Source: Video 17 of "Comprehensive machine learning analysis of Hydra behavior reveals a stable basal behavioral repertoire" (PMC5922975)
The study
The authors film Hydra, extract motion and shape features from 5 s windows of video, and use supervised classifiers and unsupervised t-SNE embedding to sort the windows by behavior.

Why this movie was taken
A Hydra polyp was filmed for 3 days and nights (12 h light/12 h dark) between two coverslips separated by a 100 µm spacer, which keeps it in view and makes its movement nearly two-dimensional. The windows were embedded in a map that was divided into regions. This movie is a grid of 42 clips (7 columns, 6 rows), all assigned to one region and played together. The panels appear to be different time windows of the same polyp, but this is not stated. No fluorescent marker is described; the animal appears bright on a dark background. Hydra has a body column and tentacles. The printed clock runs from 0.0 to 4.6 s, with frames about 0.2 s apart. No scale bar is visible.

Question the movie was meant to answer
What, if anything, do the animals in these clips do in common, and which parts of the body move or stay still?

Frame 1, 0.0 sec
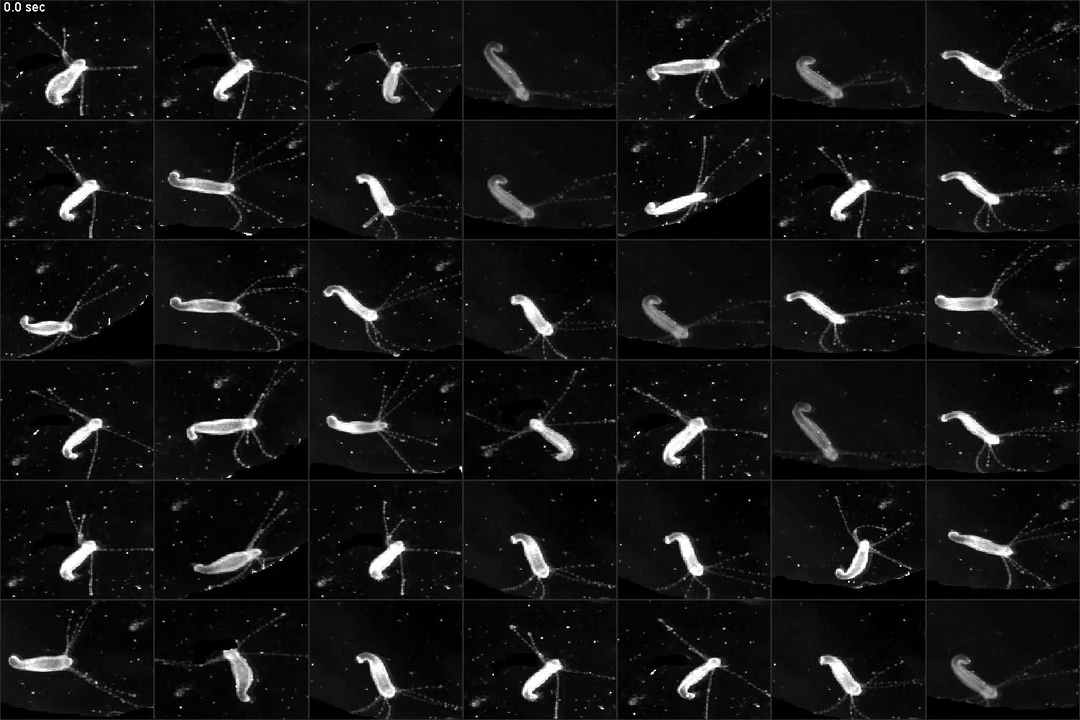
A Hydra polyp is a two-layered epithelial tube, with a mouth cone ringed by tentacles at one end and an adhesive foot at the other. Its epithelial cells are also its muscle: from other work, ectodermal cells carry mostly longitudinal fibres that shorten the body, while endodermal cells carry circular fibres that narrow and lengthen it. The two layers pull against the mesoglea and the water-filled gut, under the control of a diffuse nerve net whose distinct circuits are linked to different behaviors. The experiment asks whether windows grouped by an unsupervised map share a real motor act, and which body regions carry it out.

At the start the polyp holds a similar posture in nearly every clip. The column is moderately elongated rather than balled up, so no full contraction is under way. Thin tentacles reach well out from the head, and their beaded look probably reflects clusters of stinging cells mounted in battery cells. The end opposite the tentacles, the foot region, is often bent into a hook, which suggests uneven muscle tone across that part of the column, or a foot held against the glass. Heading and column length differ between clips, so shared posture alone does not define the group; a single frame cannot show whether any part is moving.

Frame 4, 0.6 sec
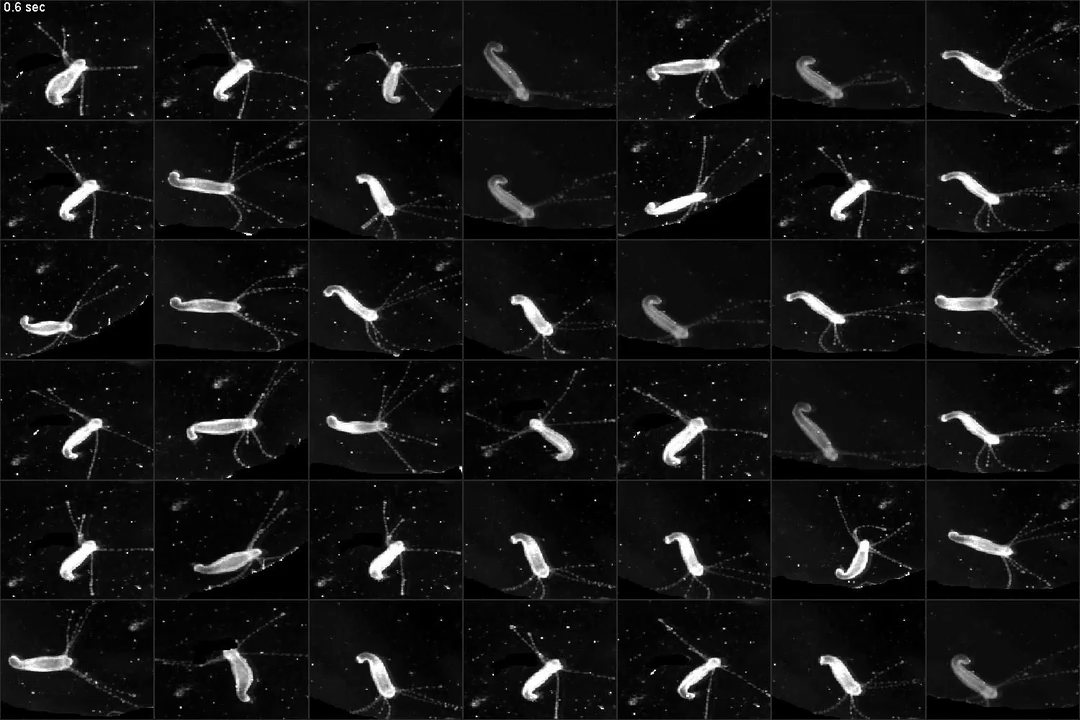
The polyp begins to move its tentacles while its column stays put. Over the first 0.6 s the outer parts of tentacles shift sideways in about a third of the clips, while their bases, the column and the hooked foot keep their places. The clearest act is in one clip, where the end of a tentacle draws in, thickens and bends to one side within about 0.4 s while the tentacle beside it hardly changes. Elsewhere the motion is a smooth creep of about 1 to 2% of column length.

This local motion is probably unequal tension around a tentacle. In other work tentacles are two-layered like the column, but their nerve cells lie only in the ectoderm (PMC10942621), so ectodermal muscle tightening along one side is a likely cause of the bending. A contraction pulse along the column is unlikely, since the column does not shorten. Water currents could also push so thin a structure, but one tentacle moving beside a quiet neighbour argues for muscle.

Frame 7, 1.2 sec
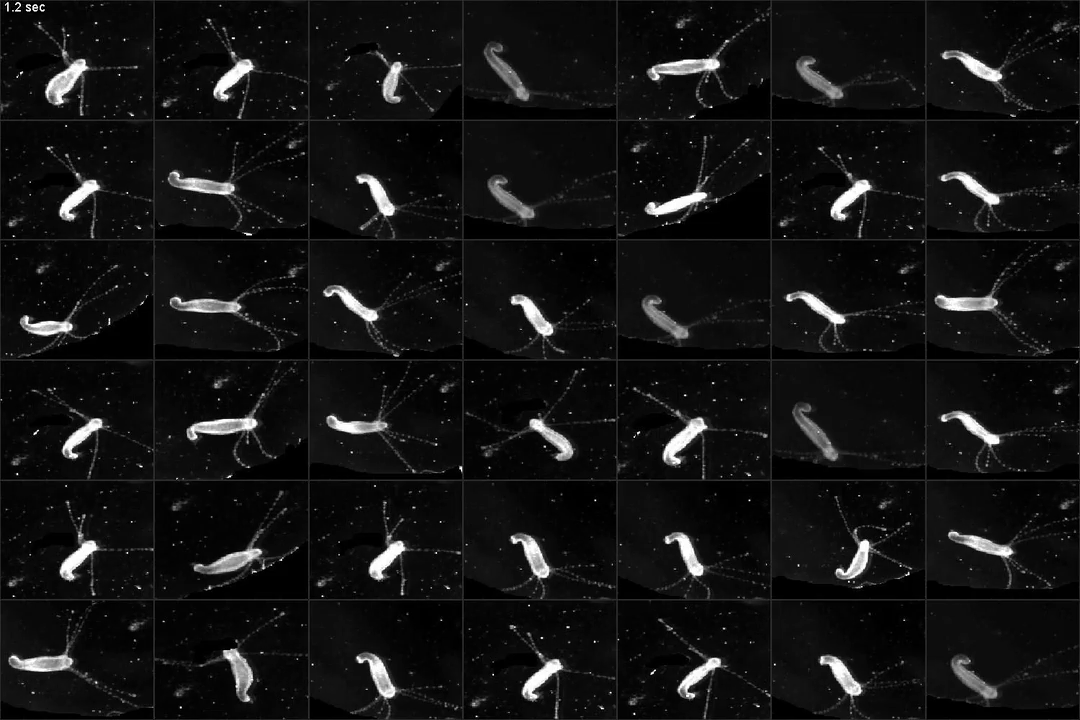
The polyp's tentacles go on swinging from 0.6 to 1.2 s, while the column neither shortens nor bends and the foot hook keeps its curl. In one dim clip a tentacle whose end was folded over starts to unfold outward. In others a bowed tentacle shifts as a whole arc, and an arched one keeps flattening. These acts occur in clips with long, thin columns and with short, thick ones, so the tentacle motion does not depend on one body length.

A tentacle that unfolds or straightens probably does so as longitudinal tension on its inner side eases and tissue elasticity takes over, rather than by a new active pull, though the frames cannot separate the two.

In calcium imaging from other work, one ectodermal circuit fires with contraction bursts and another accompanies elongation (PMC7452734). A still column suggests that the contraction circuit is quiet here, but this movie has no activity reporter to test that.

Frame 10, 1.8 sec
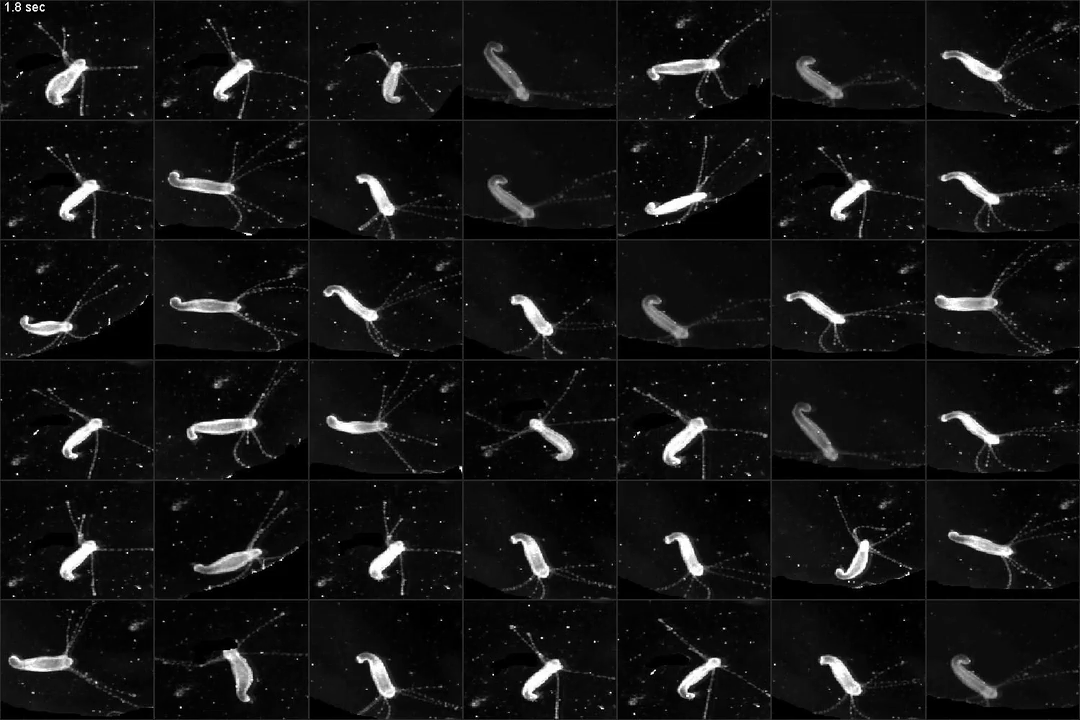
The polyp keeps its body still from 1.2 to 1.8 s and moves individual tentacles. In one clip a tentacle that had stayed curved away from its neighbours starts to swing toward them, straightening and thickening as it goes, which suggests that longitudinal muscle is shortening it. In another clip a tentacle on the same side of the head instead grows longer and thinner as it swings. A tentacle can therefore change length as well as angle while the column does neither, although tilting toward or away from the viewer could account for part of this.

No group of tentacles curls together toward the mouth, so this does not look like feeding. Slow sweeping of outstretched tentacles would suit a sit-and-wait predator by widening the water its stinging cells can reach, though no prey capture is seen here.

Several clips show almost the same column angle, foot hook and tentacle arrangement. If they are nearby windows of one polyp, they are not fully independent examples, so the differently oriented clips are the stronger evidence for a shared act.

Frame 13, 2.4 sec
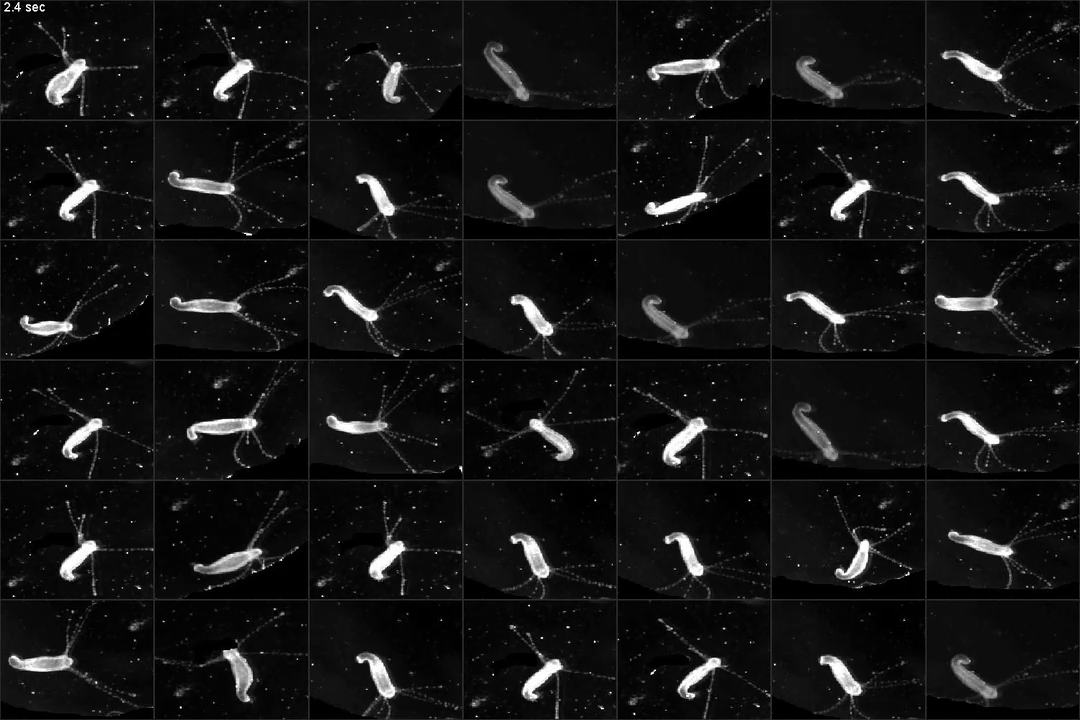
The polyp keeps swaying its tentacles through 2.4 s on a motionless column. In the clip with the swinging, thickening tentacle, that tentacle is now straight and much nearer its neighbours. The folded-over tentacle in the dim clip has opened most of the way, so that its end points outward. Another tentacle, held out beside a still neighbour, has begun to tilt slowly. Motion is small near the head and larger toward the tips, as expected if bending near the base or along the shaft is carried outward.

The same act appears in several of the clips where the polyp looks much dimmer. That dimness is probably a difference in illumination rather than in the animal, and it may mark another time of recording. If so, the polyp swayed its tentacles on separate occasions, but the clips do not say whether these were day or night. Moving tentacles also mean that these windows are not complete quiescence.

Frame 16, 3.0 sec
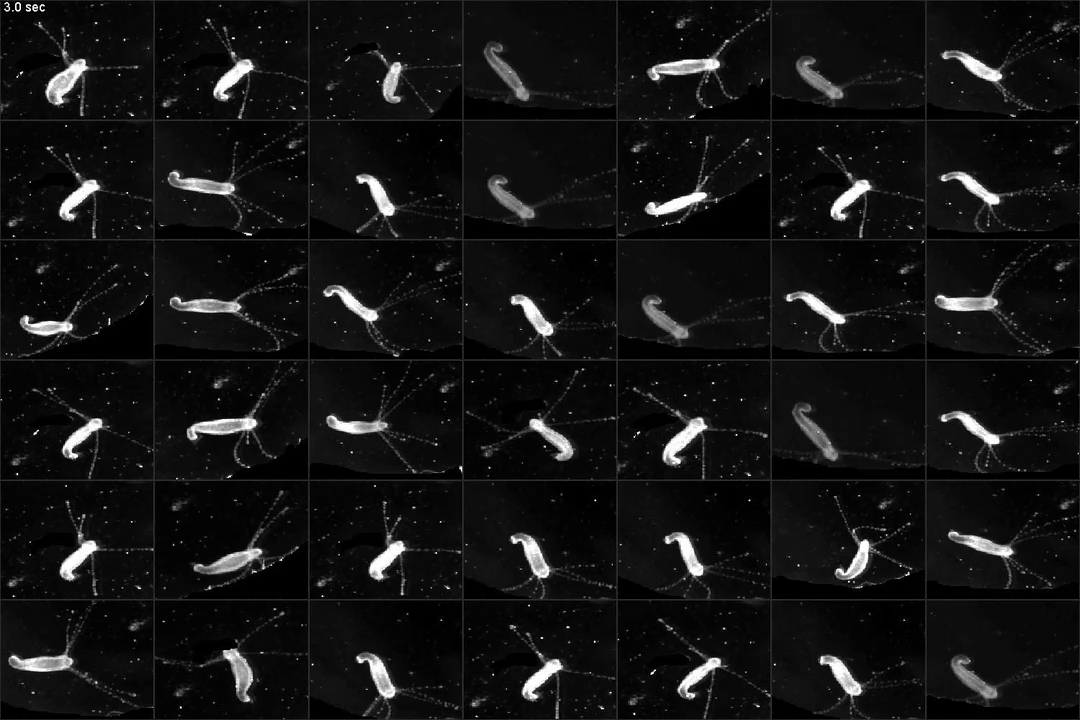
The polyp's tentacles still move from 2.4 to 3.0 s, while in every clip the column keeps its length and the foot end keeps its hook. The tentacle that was folded over in the dim clip is now almost fully extended. In another clip two tentacles on the same side of the head have both become straight, splayed shafts, one of them having lost its curve during this interval. In a third, one tentacle slowly pivots toward its neighbour.

The tentacles do not move in step. Within one head some swing while others hold their place, and directions differ between neighbours. That favours separate control of each tentacle over a single command to the head or a current carrying them all together.

The 42 clips now cover up to about two minutes of polyp time, if the windows do not overlap, without a visible contraction. This does not show that contractions are rare, because the map grouped these windows by shape and motion and would be expected to place contracting windows elsewhere.

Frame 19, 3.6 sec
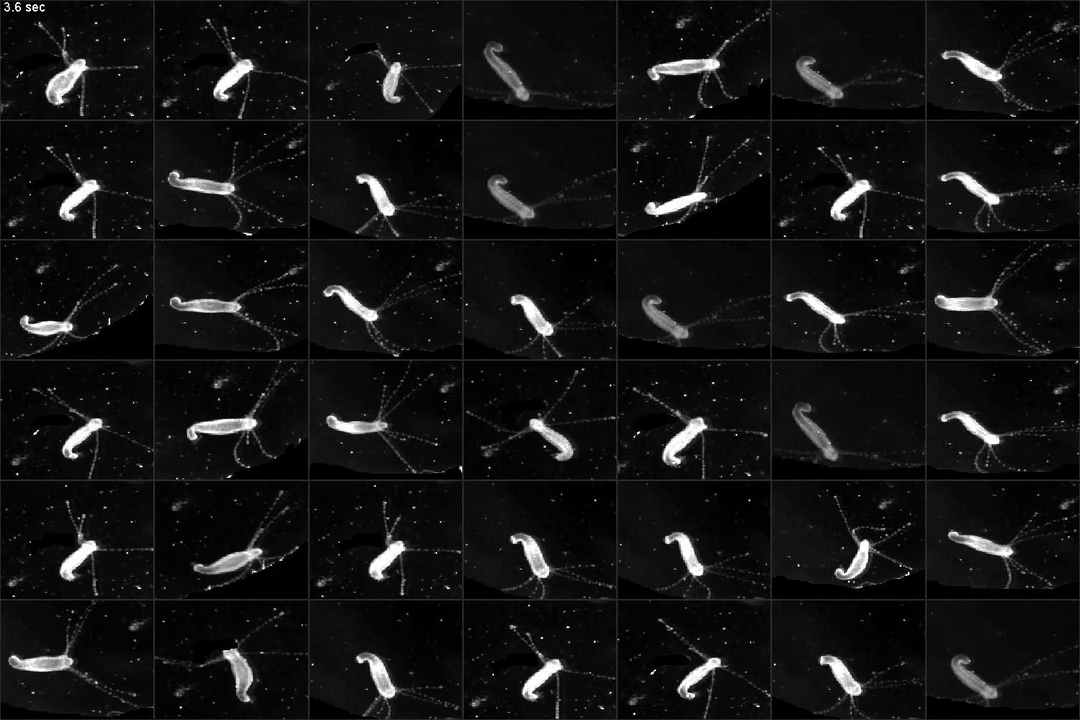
The polyp's strongest movement passes to different tentacles from 3.0 to 3.6 s. In one clip a tentacle looped back toward the foot, nearly still until now, starts to draw its bulge inward, so the loop narrows, while a second looped tentacle on the same head hardly changes. Elsewhere a splayed tentacle still creeps outward, and some that moved earlier have come almost to rest. Each tentacle therefore seems to have its own start and stop, as would be expected of independent local control. Other work cites pacemaker activity in isolated tentacles (listed in PMC7452734), which would fit, but no such activity is recorded here.

The column and foot hook stay where they were, and no mouth opening is visible, although the mouth is too small here to exclude a slight one. The coverslips could help by pressing on the column and damping weak body movements, while the much thinner tentacles probably remain freer to bend.

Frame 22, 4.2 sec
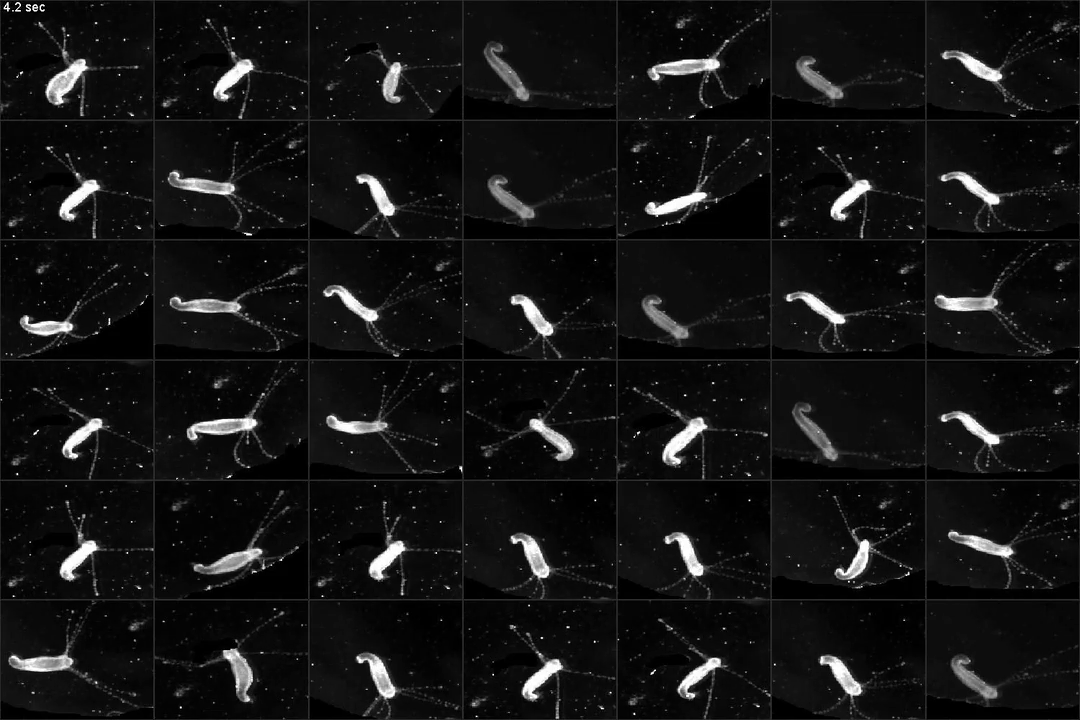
The polyp goes on moving single tentacles from 3.6 to 4.2 s. The looped tentacle keeps narrowing its loop, its bulge having shifted about 3% of column length since 3.0 s. In another clip a tentacle standing beside a near-stationary neighbour keeps closing the angle between them. Column and foot hook remain still, so the tentacles are the moving part and the rest of the animal is the anchor.

What the clips share is probably more specific than a still body. No clip shows a tight ball with withdrawn tentacles; each has an uncontracted column with tentacles held out. The group therefore looks like tentacle swaying during the pauses between body movements, in which longitudinal muscle of the column is probably not strongly active while some tentacle muscle is. The amount of sway differs between clips, and in a few the tentacles hardly shift, so the grouping may rest partly on posture.

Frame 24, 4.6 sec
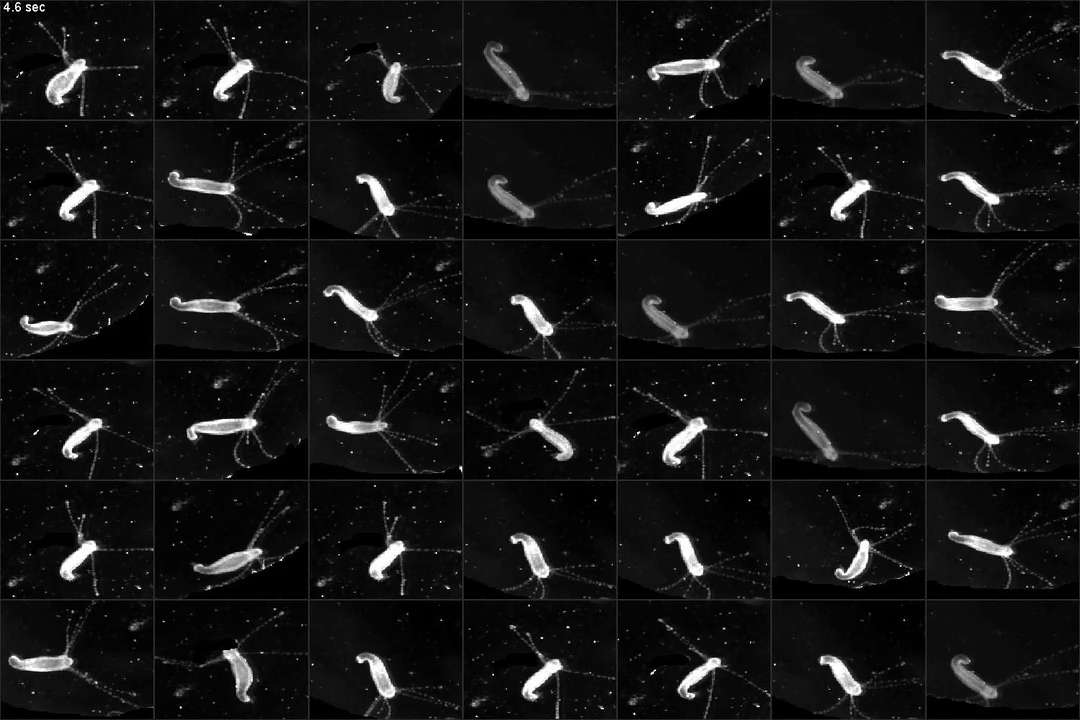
The polyp ends the window with its column where it began and its tentacles rearranged. From 4.2 to 4.6 s the shifts are smaller than before, but one tentacle still moves closer to its neighbour and a few others creep on. Since the start, tentacles have moved by more than about 2% of column length in roughly three quarters of the clips, and by a tenth or more in the most active. The column's length changes by no more than about 3% in any clip, with a slight tilt in one or two.

The shared act is therefore slow tentacle swaying on a nearly motionless body. Most swings run one way through the window, so a full to-and-fro cycle would probably take longer than 5 s. Nerve-free Hydra are nearly motionless in other work (PMC10942621), so this swaying probably needs nerve-driven muscle, most likely in the tentacle ectoderm. Passive drift in weak currents remains possible for the smallest shifts, but specks in the water hold still and neighbouring tentacles move differently.

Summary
A Hydra polyp moves by setting two epithelial muscle layers, longitudinal ectodermal and circular endodermal, against an elastic mesoglea and a water-filled gut, under the control of a nerve net. In this movie the polyp sways its tentacles while its body stays nearly motionless. From 0.0 to 4.6 s tentacles swing sideways, unfold, straighten, narrow their loops, or change length, each on its own schedule. Tentacles shift by more than about 2% of column length in roughly three quarters of the clips. Column length changes by no more than about 3%, with a slight tilt in one or two clips, and the hooked foot keeps its curl. Tentacle nerve cells lie only in the ectoderm in other work (PMC10942621), so uneven shortening of ectodermal muscle along a tentacle is the likely cause of the bending. Such sweeping would suit waiting for prey, but no capture is seen. The movie carries no reporter of nerve or muscle activity.

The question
The clips share slow tentacle swaying on an uncontracted, nearly still body. The tentacles are the moving part, with the largest shifts toward their tips, while the column and foot region stay in place. The motion is neither a contraction nor a coordinated curling toward the mouth, since the column keeps its length and tentacles of one head move separately. Heading, column length and tentacle arrangement differ between clips, so a single pose does not explain the grouping. The movie answers the question clearly for most clips. In about a quarter the tentacles hardly shift, so posture may also have helped to group them. It cannot show which neurons or muscles are active.

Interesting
First, tentacles of one head move independently. One swings, narrows its loop or lengthens while its neighbour holds, and they start and stop at different times. This suggests local control of each tentacle, perhaps by its own pacemaker. I am confident of the independence but not of its cause; calcium imaging of tentacle neurons and ectodermal muscle, with a tracer for water currents, would test it.

Second, most swings run one way for the whole window. The swaying cycle is then probably longer than 5 s, so each clip would catch only part of it. I am moderately sure; following the same tentacles through the continuous recording would give the period and show whether direction reverses regularly.

Third, some clips look like neighbouring windows of one bout, because one clip ends with almost the same posture in which another begins. Swaying may therefore last well beyond 5 s while the body stays anchored. I am unsure, since the order of the clips is not given; the original timestamps would settle it, and would also show how swaying bouts relate to contractions and to the light cycle.

